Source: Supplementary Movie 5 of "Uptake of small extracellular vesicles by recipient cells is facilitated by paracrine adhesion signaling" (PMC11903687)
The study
The authors collect small extracellular vesicles (sEVs) released by human tumour cells, add them to other human cells in culture, and use single-particle and single-molecule imaging to study how the vesicles interact with the recipient cell's plasma membrane and how they are taken up.

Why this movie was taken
It is one of the two-colour recordings used to compare the positions of single membrane molecules and single sEVs. The recipient is a living PZ-HPV-7 cell (human prostate epithelial, normal). Green: single molecules of integrin β1, an adhesion receptor, carrying a Halo7 tag labelled with the dye TMR. Magenta: a single sEV from PC-3 cells (human prostate cancer), labelled through CD81-Halo7 with the dye SF650T. TIRF microscopy, which shows only fluorescence at or near the membrane facing the glass. Single merged panel after an opening title card. Recorded at 30 Hz (about 33 ms per frame), replayed at 10 Hz; no clock is printed. Scale bar 100 nm. Any yellow arrowhead was added by the authors.

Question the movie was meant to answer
Where are the integrin β1 molecules relative to the vesicle, and does this change over time?

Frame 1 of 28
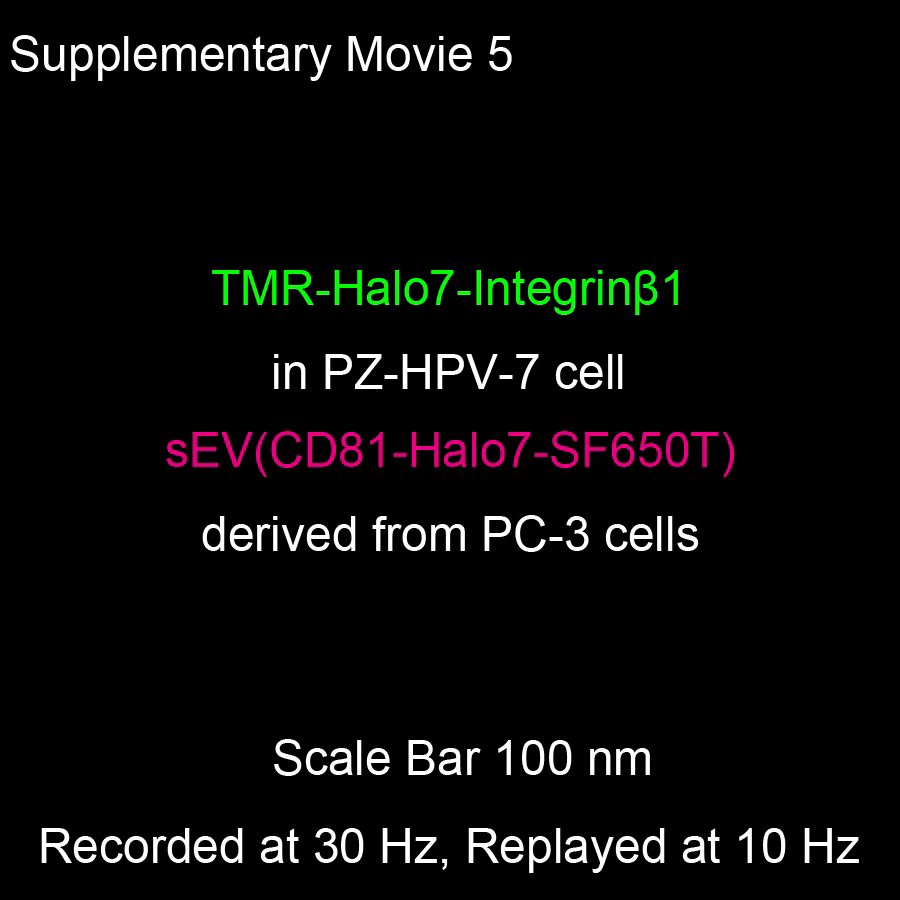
The system is a contact between a living PZ-HPV-7 cell, a normal human prostate epithelial cell, and a small vesicle shed by a PC-3 prostate cancer cell. Integrin β1 pairs with an α subunit in the recipient's plasma membrane; from other work, these heterodimers switch between bent, low-affinity and extended, active forms, bind matrix proteins such as laminin and fibronectin, and couple through talin to actin. Free integrins diffuse laterally, whereas engaged ones slow or stop. Tumour vesicles carry integrins of their own and often matrix proteins, so recipient integrins could hold a vesicle directly or through a shared ligand, and might then signal or help bring it inside.

The experiment asks whether single TMR-tagged integrin β1 molecules come to the CD81-marked vesicle, and how long they stay. Thirty frames per second is fast enough to separate a molecule diffusing past from one that lingers. Because a vesicle is usually smaller than the diffraction limit, overlap alone would show proximity rather than binding; shared movement or repeated, prolonged residence would be stronger evidence. Sparse labelling may also leave bound integrins unseen.

This opening frame is only the title card, so the state of the membrane and vesicle is not yet known.

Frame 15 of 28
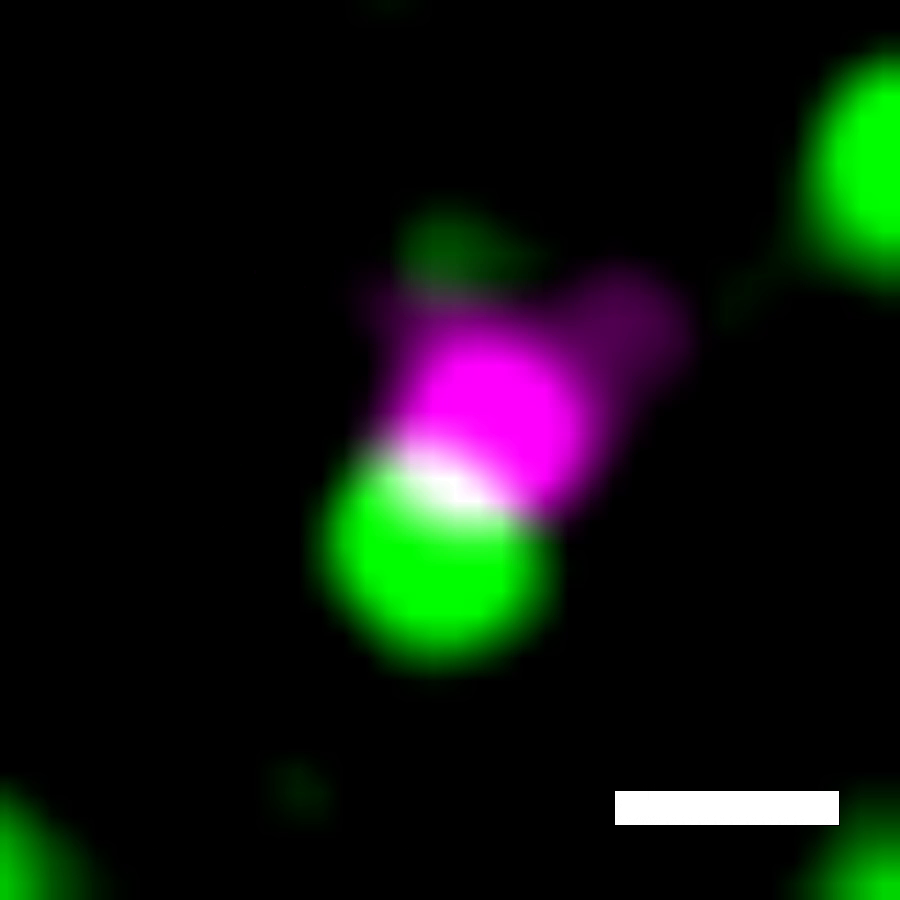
A PC-3 vesicle now sits at the recipient cell's glass-facing membrane with a β1 integrin beside it, close enough for contact. The TMR-integrin signal overlaps one edge of the CD81 signal, but their centres are roughly 60 nm apart by the scale bar. That offset could fit a receptor at the rim of the contact, since small vesicles are commonly 50-150 nm wide, though localisation and colour-registration errors also contribute. A second, much weaker β1 signal lies about 75 nm from the vesicle on its other side; it could be a molecule moving through, or noise. Brighter integrins lie about 200 nm or more away, so the nearby membrane has β1 that is not at the vesicle.

This first view of the membrane cannot show when the integrin arrived or whether it is bound. Integrins diffusing freely at about 0.1 µm²/s, a plausible value from other cells, would typically move about 100 nm between frames. Staying this close for many frames would therefore suggest binding or confinement, while prompt departure would suggest a passing encounter.

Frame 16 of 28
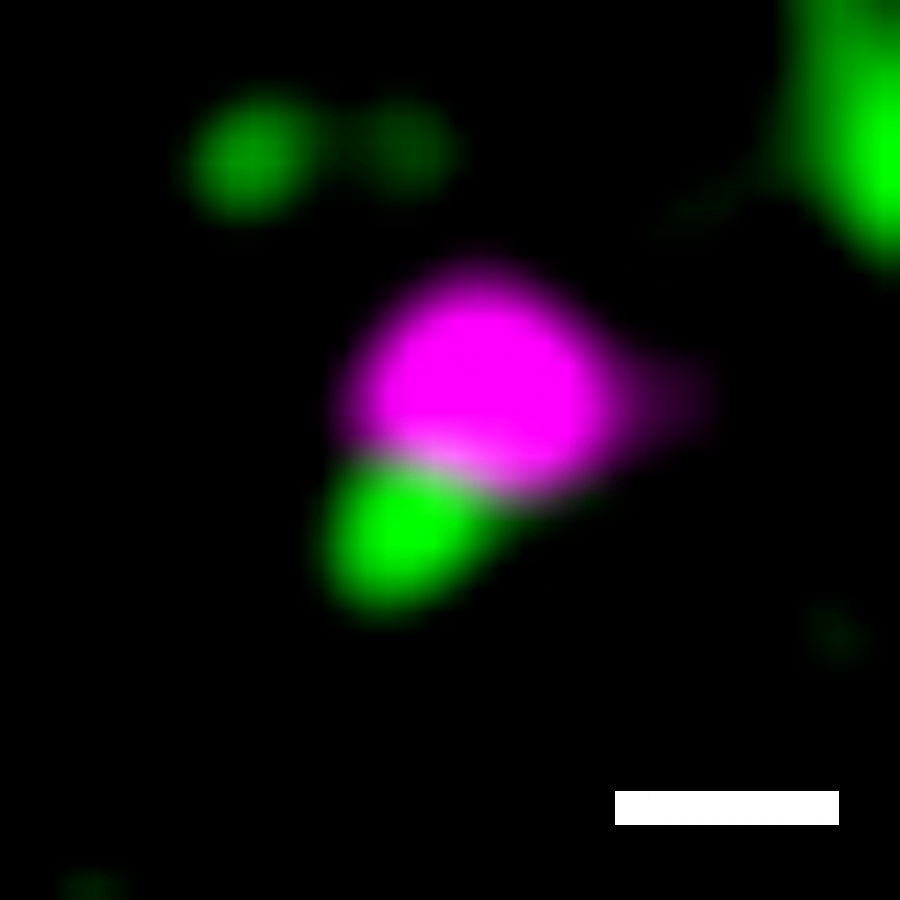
The β1 integrin stays at the vesicle's edge for another 33 ms, as expected if it is bound or confined there. It and the CD81-marked vesicle each shift only about 15 nm, within plausible localisation error, and their centres remain about 65 nm apart. At the diffusion rate assumed earlier, only a few percent of steps would be this short, so free diffusion looks less likely, though one interval cannot settle it. The integrin's dimmer, smaller signal is probably photon fluctuation rather than departure.

Elsewhere, β1 signals at two corners of the field are gone, as is the weak one that lay close to the vesicle's other side. Two weak ones now lie 110-150 nm from the vesicle; these could be molecules moving through, or noise. However, a bright integrin far from the vesicle also stays nearly in place, although the field's edge cuts it off, so its true centre is unknown. Slow motion alone may therefore not show that the vesicle is what holds its neighbour.

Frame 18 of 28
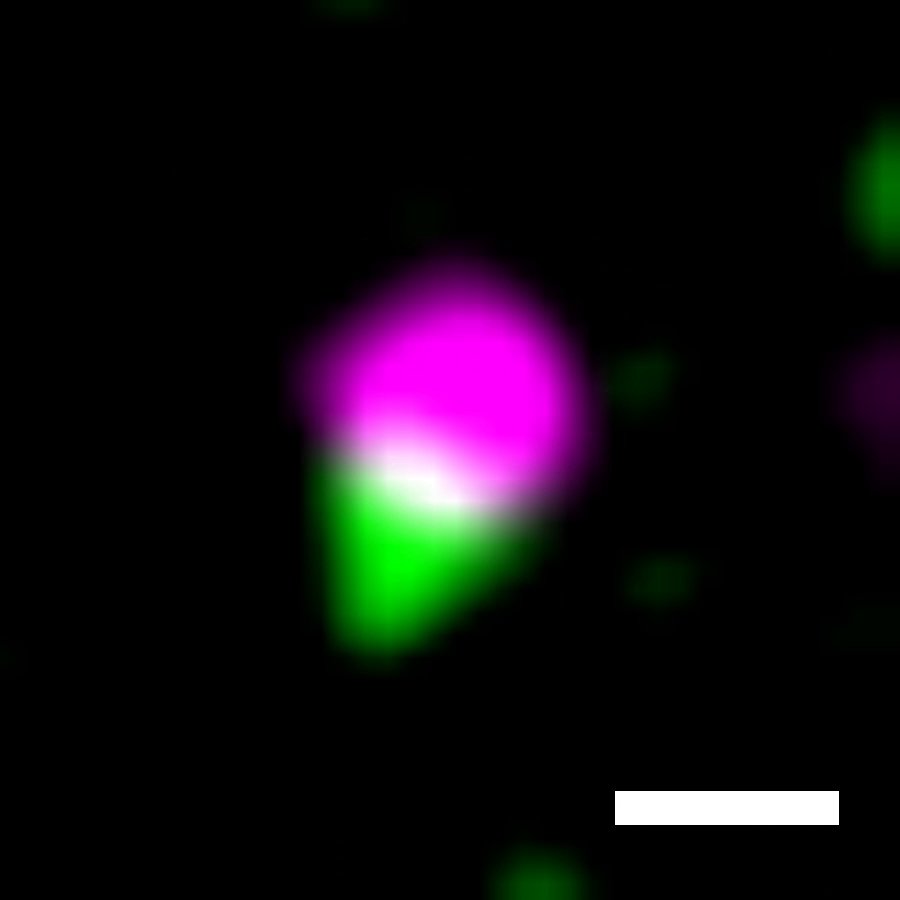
The β1 integrin still sits at the same edge of the vesicle another 33 ms on (the file shows the previous image twice, so no more time has passed), which strengthens the case for binding or confinement there. Its centre has hardly moved, whereas free diffusion at the assumed rate would typically carry it about 100 nm. The integrin and CD81 signals overlap more strongly, with centres now roughly 55 nm apart, because the vesicle's centre shifted about 15 nm; a change this small is within localisation error and does not show the receptor moving under the vesicle. A second integrin replacing the first also cannot be excluded.

The two weak β1 signals near the vesicle have gone, as expected for molecules passing through, or for noise. The distant bright integrin has dimmed and shrunk at the field's edge; it may have moved partly out of view, or lost signal. A trace of CD81 signal appears about 190 nm away at the field's edge, too weak to identify. The vesicle stays docked, with no sign of uptake.

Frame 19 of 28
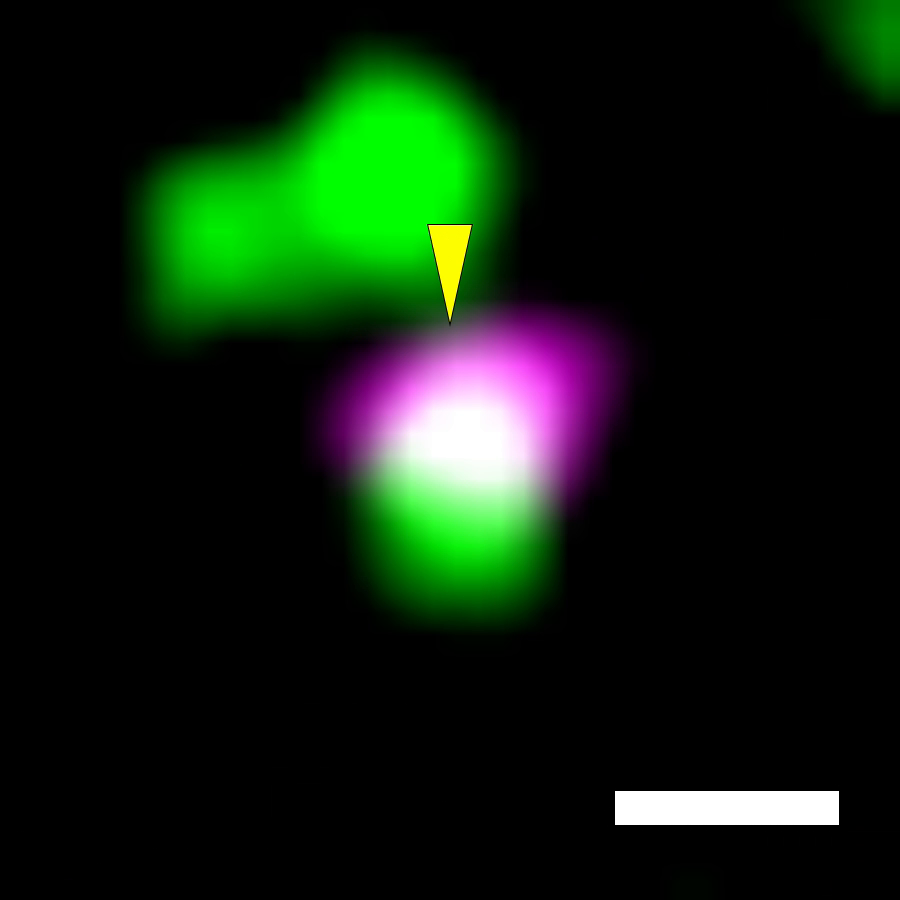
The β1 integrin beside the vesicle now lies largely under or against it. In 33 ms its centre moves about 30 nm and the CD81-marked vesicle about 10 nm, roughly halving their separation to a little under 30 nm, and much of the TMR signal now overlaps CD81. This exceeds the earlier jitter, but it is still short for free diffusion, so it may be a receptor shifting within the contact rather than a new binding step. The authors' arrowhead, which marks colocalisation, appears here.

More β1 has also come close: a bright signal joined to a weaker one lies about 115-140 nm from the vesicle, where almost none was seen before. Probably one or two integrins diffused in from outside the view, though a dye recovering from a dark state would look the same. They are neighbours rather than partners so far; whether they stay will show if β1 gathers here or merely passes. The vesicle remains docked.

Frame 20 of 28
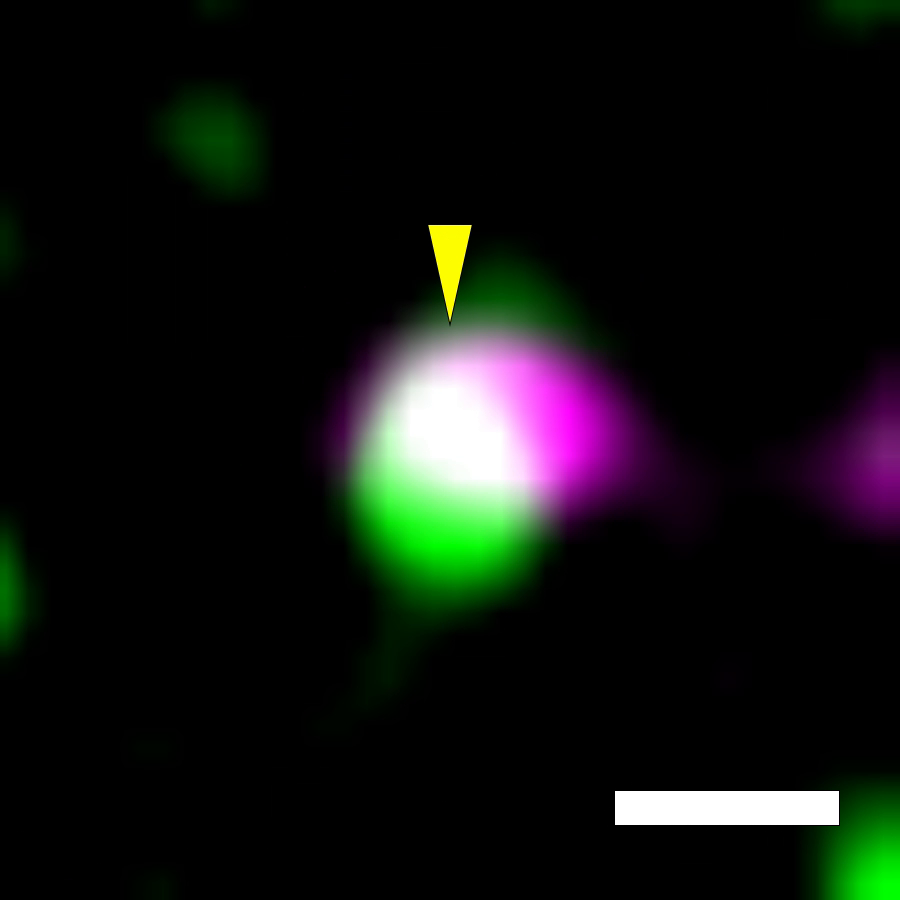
The β1 integrin at the vesicle is still there 33 ms on, while its bright neighbours have gone, so the contact seems to hold β1 longer than the membrane around it does. The TMR and CD81 centres are now about 25 nm apart, essentially unchanged, so the closer overlap has persisted, as expected for a receptor within the contact.

The joined β1 signals seen 115-140 nm away lasted one frame here, which fits molecules diffusing past, though dye blinking or bleaching could also remove them. One of them could instead have reached the vesicle, since a step of that length is plausible, and either joined or replaced the resident integrin. The faint β1 signal on the vesicle's opposite rim is too weak to count as a second bound receptor.

A weak CD81 signal about 170 nm away, where a trace lay 67 ms earlier, may be another vesicle partly in view, or noise. The main vesicle remains docked.

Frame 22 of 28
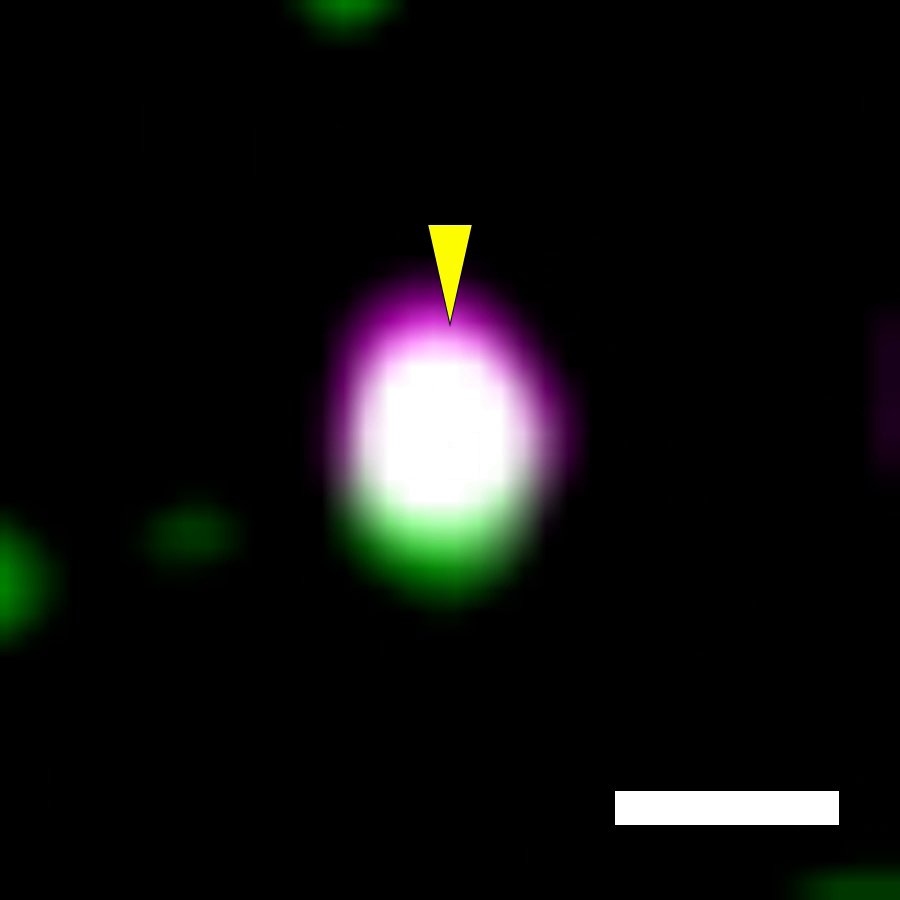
The β1 integrin is still held at the vesicle another 33 ms on (one image is shown twice in between), now about 170 ms after it was first seen there, and it lies almost entirely within the CD81 signal. The centres are roughly 15 nm apart. This time the CD81 centre shifted about 20 nm toward the integrin, which moved only about 10 nm. The vesicle may be rocking or settling over a fairly stationary receptor, but a shift this small could also be noise, and it is not the shared movement that would show a tether.

The separation has fallen from about 65 nm over several views, which is harder to dismiss as jitter than any single step. It fits β1 moving from the rim into the contact, or one molecule replacing another.

The faint β1 on the opposite rim has gone, supporting its rejection as a second bound receptor. The neighbouring CD81 signal has nearly vanished. Another β1 persists at the field's edge, so lingering may not be unique to the vesicle.

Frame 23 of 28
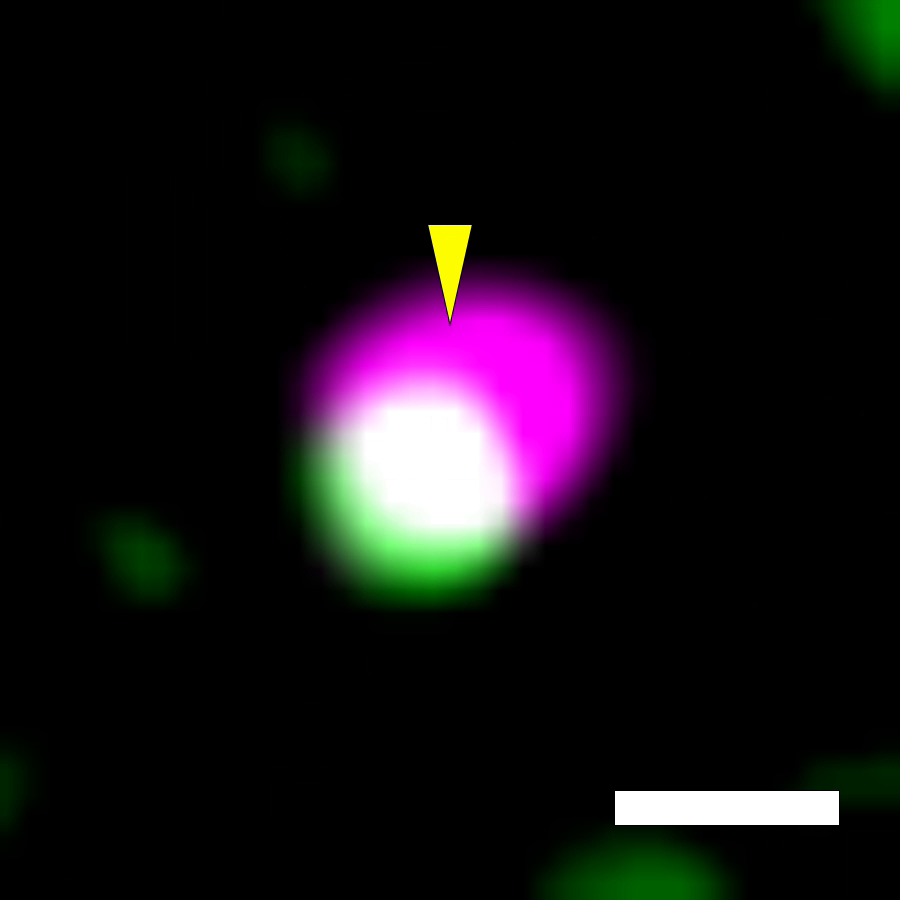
The β1 integrin remains at the vesicle about 200 ms after it was first seen there, but it now lies off-centre again, toward one side of the CD81 signal. The TMR centre moves roughly 15 nm and the CD81 centre about 10 nm the other way, so their separation rises to about 35 nm. Each step is within plausible error, and the reversal weakens my earlier reading of a steady move from rim into contact. A receptor tethered loosely and wobbling within a small zone fits better, although localisation noise around a fixed position would look similar.

The opposing shifts do not show the shared motion expected of a rigid link. The CD81 signal is also broader and brighter, perhaps because the vesicle tilted or settled nearer the glass, or its dyes fluctuated; it shows no sign of uptake.

Most β1 at the field's edges has turned over and the lingering signal there is not seen in this image, while a weak one about 155 nm away may persist.

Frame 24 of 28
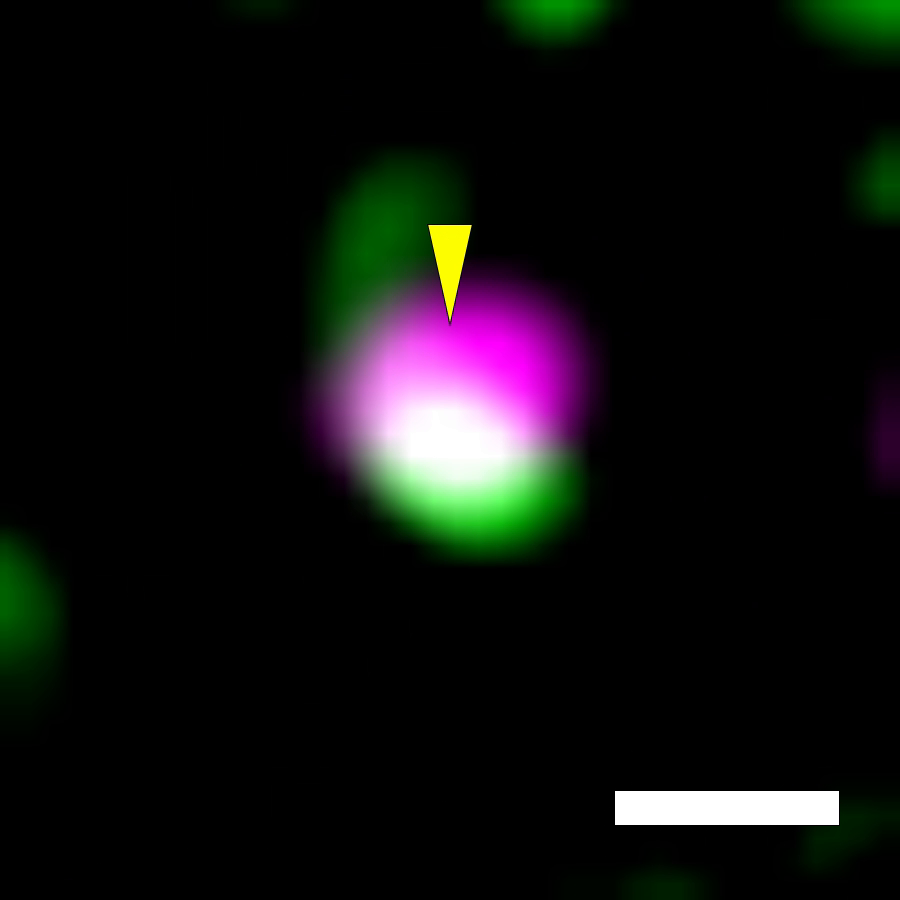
The β1 integrin stays at the vesicle, now about 230 ms after it was first seen there, while a second, weaker β1 signal appears against the opposite rim. The resident TMR centre shifts about 20 nm along the vesicle's edge and the CD81 centre about 10 nm, leaving them about 25 nm apart. This fits a receptor wobbling on a loose tether, though localisation error, or overlap with the newcomer's signal, could contribute.

The newcomer lies roughly 75 nm from the vesicle's centre, and its elongated signal runs into the resident's. It could be the faint β1 that was nearby 33 ms earlier, smeared by movement during the exposure, or another molecule arriving. One view cannot separate a second binding event from a passing encounter, and earlier neighbours left within a frame or two.

The lingering β1 at the field's edge is back at nearly its old position, so it probably dimmed rather than left. This shows that a single missing frame is weak evidence of departure.

The CD81 signal is compact again, so its previous broadening was probably fluctuation rather than lasting settling. The vesicle remains docked.

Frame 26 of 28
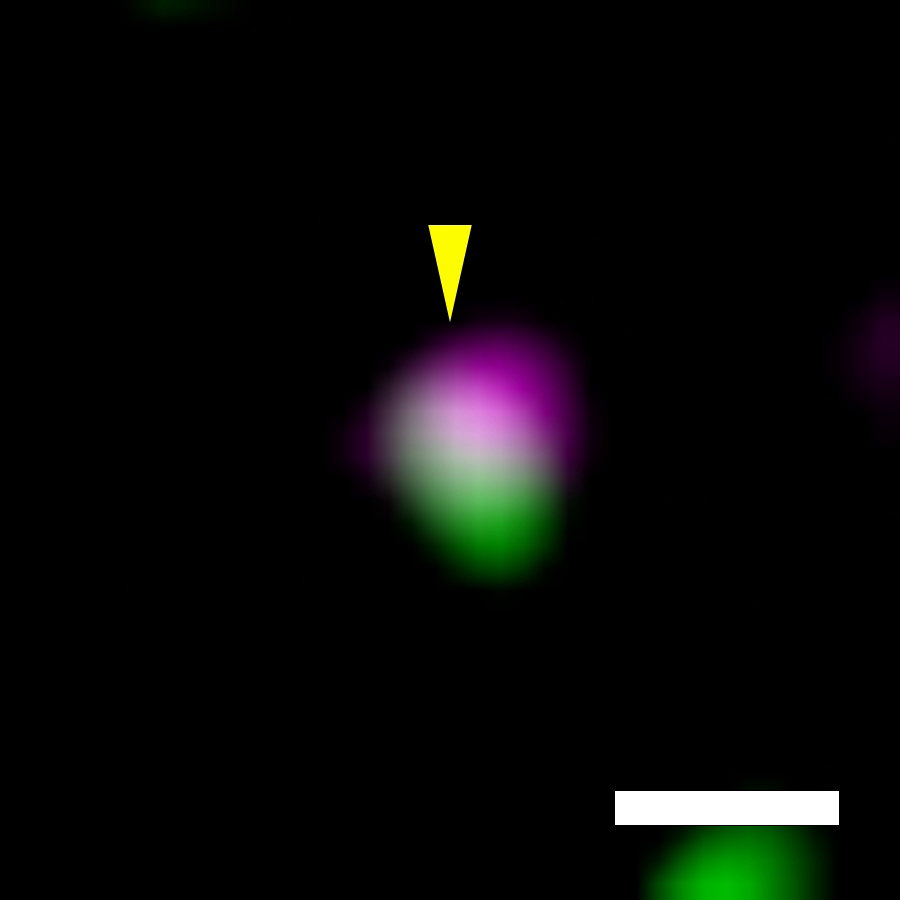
The β1 integrin remains at the vesicle 33 ms on (one image is shown twice in between), about 270 ms after it was first seen there, while the second β1 against the opposite rim has gone. That newcomer therefore behaved like a passing molecule, although dye blinking or bleaching could also have removed it.

The TMR and CD81 centres both shift about 10-15 nm in roughly the same direction and stay a little over 20 nm apart. Shared movement is what a tether would produce and contrasts with the earlier opposing shifts, but a step this small is near localisation error and could be drift of the whole sample.

Both signals have also dimmed, each to less than half its previous total. The membrane and vesicle may have lifted slightly out of the TIRF field, or the two dyes may have fluctuated independently. A bright β1 about 230 nm away argues weakly against a general focus loss. The CD81 signal remains in place, so dimming alone does not show uptake.

